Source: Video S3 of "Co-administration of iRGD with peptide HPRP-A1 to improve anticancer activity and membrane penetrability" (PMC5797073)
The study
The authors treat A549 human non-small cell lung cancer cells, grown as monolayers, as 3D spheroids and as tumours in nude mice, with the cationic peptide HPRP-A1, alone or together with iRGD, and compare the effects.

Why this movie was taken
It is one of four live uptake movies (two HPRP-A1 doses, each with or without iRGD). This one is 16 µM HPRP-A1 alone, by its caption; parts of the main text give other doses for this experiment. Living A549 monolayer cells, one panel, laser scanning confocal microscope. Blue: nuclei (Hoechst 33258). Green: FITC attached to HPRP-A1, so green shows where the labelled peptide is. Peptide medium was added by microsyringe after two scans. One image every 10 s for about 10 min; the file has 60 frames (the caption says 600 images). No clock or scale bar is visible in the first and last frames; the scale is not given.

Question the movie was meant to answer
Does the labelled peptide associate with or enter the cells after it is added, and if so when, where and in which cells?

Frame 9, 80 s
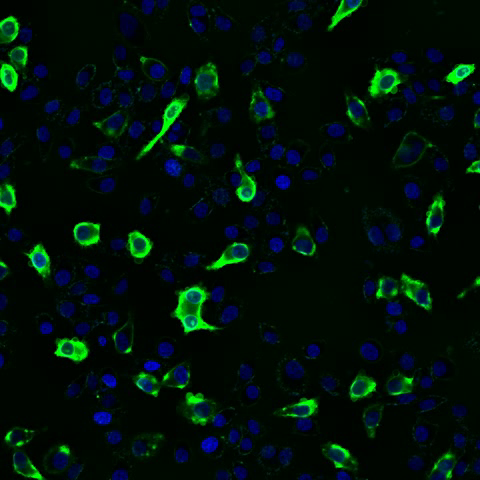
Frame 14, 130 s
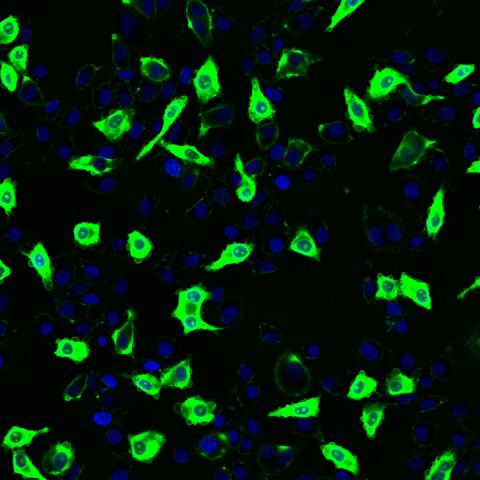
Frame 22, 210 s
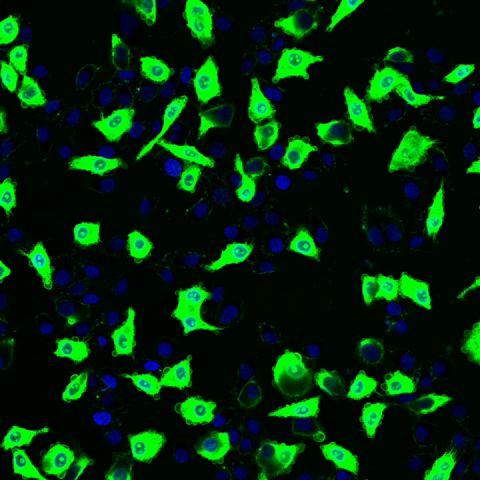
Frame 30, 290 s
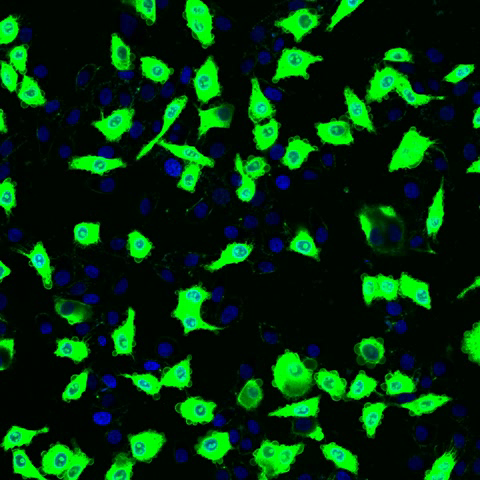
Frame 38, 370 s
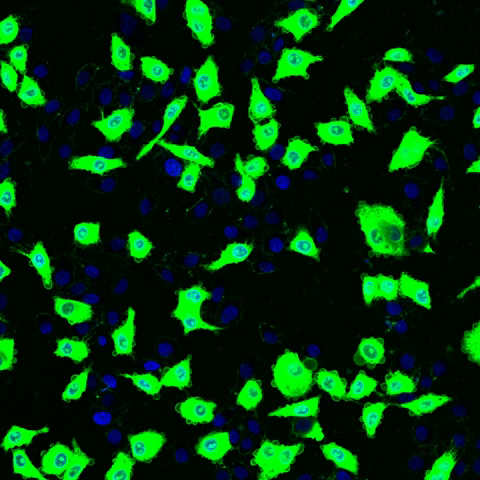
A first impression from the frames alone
A loading boundary stalls across one cell, and the nucleus loads before the far cytoplasm. Seen: a focal peptide spot appears at one pole by about 100 s. A bright cap covers that half by 180-200 s, and the nucleus beside it already holds a bright internal spot. The opposite cytoplasm stays as a dim crescent with a fairly sharp edge until about 290-320 s and evens out by about 350 s. The usual order, cytoplasm then nucleus, is therefore not fixed: the nucleus loads when the local front reaches it. Established: a small free peptide should cross a cell in seconds. Inference: dense binding sites probably capture the peptide and make a sharp saturation front, or endoplasm, organelles or cortex divide the cytoplasm. Slow influx through a stationary breach, uneven cell thickness, or a second overlapping cell could look similar. Saturation hides the gradient inside the cap.

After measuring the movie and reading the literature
Peptide slowly crosses a cell from one side
In one large cancer cell the labelled peptide first appears at a single spot and then creeps across over about four to five minutes, filling the nearby nucleus before the far side of the cell; the front moves steadily rather than stalling, and this nucleus-first order is uncommon in other cells.

The claim kept is narrow. In one large A549 cell the peptide appears first at one pole and crosses the cell over several minutes, reaching the nearby nucleus before the far cytoplasm. The tests that would give the cause, namely an inert co-dye, unsaturated recording, FRAP and a z-stack, cannot be run on this material.

A bright spot appears at the upper pole at about 90 s and grows. Arrival in the cytoplasm rises from 110 s beside it to 260 s at 30-36 pixels (rho 0.90). The nucleus lies just below the spot and is bright while the opposite cytoplasm is dim; that side fills only near 380-400 s. Two words in the first report do not hold. The boundary does not stall: the levels advance 1.2-1.3 pixels per 10 s. Nor is it sharp along this axis: the fall from 200 to 80 covers about 10 pixels, and clipping hardens the edge of the cap.

The order follows mainly from the nucleus's position. At equal distance from the spot it is later than nearby cytoplasm and then level, although two other comparisons put it slightly ahead. It is not a general rule: the nucleus precedes farther cytoplasm by at least 10 s in 4 of 26 cells here and follows by that much in 13; in Video S4 the counts are 6 and 22 of 34. Looser measures give higher counts. Slow one-sided loading is itself a minority behaviour, 8 of 35 cells here and 4 of 38, 2 of 3 and 1 of 9 in Videos S4, S1 and S2, with an entry point chosen from the data and some merged neighbours.

Slow spread of a binding peptide from a local breach is the preferred account, at about 65%. Linear diffusion with D about 0.7-0.9 square pixels per second fits the distal cytoplasm to 4-5 grey levels, so saturation of binding sites is not needed in this cell. The same model failed in the one other cell with a valid track, and two other cells filled near-linearly. A capture front or spreading membrane damage therefore remains possible. Binding and physical scale are inferred, and the Hoechst signal changed during loading.

Fig 5, the supplement and the passages read treat uptake as population timing and intensity. Single-site entry and intracellular spread are already shown for histatin-5 in Candida. What remains is a slower, human-cell example.

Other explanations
1. Saturating capture front (first reader's inference): about 15% as main cause in the named cell. For: bright area grows slowly and near-linearly in two other cells (S1 near 348,400: 5 to 269 px, 350-590 s; S3 cell below the triangle: 115 to about 350 px, 220-440 s), and linear diffusion fails in the latter. Against: broad 10 px gradient and adequate linear fit in the named cell. Clipping prevents a decision.
2. Slow supply through a growing breach: contributes, since the boundary signal rises from 0 to 226 over 150 s. Whether it suffices with little intracellular slowing is untested.
3. Membrane damage opening sideways from the first site: 10-15%. For: rim labelled all round from about 120-130 s, left cortex leads, uniform influx lowers rms from 5.19 to 4.09. Not separable in one plane.
4. Overlapping cell or thickness step: about 3%. One closed rim with one nucleus is seen, and a static step would not move; no z-stack.
5. Fixed organelle partition: about 5%; no stationary edge seen.
6. Clipping, codec or focus: sharpen the edge or alter nuclear levels; unlikely to create the distance order.

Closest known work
Nearest: PMC2568956 (opened). FITC-histatin-5 on Candida: surface binding, one entry site per cell, then spread through cytoplasm by diffusion, with dyes entering at the same site. Left as new: a human cell, a front lasting minutes rather than rapid spread, and a nucleus filled before the far cytoplasm in this cell.
PMC5333355 (opened): FITC-PuroA on Candida; entry at a single point, nuclear signal within 30-60 s. Yeast; no front measured in the passages read.
PMC4583266 (opened; Fig 2 not viewed): FITC-HPRP-A1 itself on HeLa, every 30 s to 180 s, entry by membrane damage. No intracellular front in the passages read.
PMC6338858 (abstract only): LL-37 floods E. coli and much stays bound; supports dense intracellular binding, in bacteria.
PMC11292251 (abstract only): oligoarginine entry after membrane damage, bacteria.
'Nucleation zones' of arginine-rich peptides in mammalian cells are a memory lead; searches did not return those papers, so priority there is untested.

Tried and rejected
Stalled boundary: rejected for the named cell.
Nucleus as a faster path or stronger sink: unresolved, not supported overall. Against it: within 6 px of the spot nucleus 150 s, cytoplasm 110 s; level at 14-18 px (180 s both; also level at thresholds 40 and 100). For it: at the same rows the nucleus leads left cytoplasm at 190 s (98 against 58; right cytoplasm 84), and with the automatic entry point it is 10 s earlier than cytoplasm at similar distance (160 against 170 s).
Nucleus-first as a general order: against. Of the 8 slow one-sided S3 cells, the nucleus precedes far cytoplasm in 2, one being the named cell; equal in 2, later in 4. A looser sector measure gave more: nucleus >=20 s before the last sector in 9 of 15 polar S3 cells and 5 of 11 in S4 by half-final level, but only 3 of 32 and 4 of 37 of all cells by fixed threshold (a check batch, printed as). The answer depends on the measure.
Cell size as cause: weak in S3 (rho 0.14).
Diffusion in other cells: binucleate tracks misplaced, cell below triangle poor.
Segmentation merges touching cells, e.g. two that load separately in S4. A check crashed and was rerun as a check.

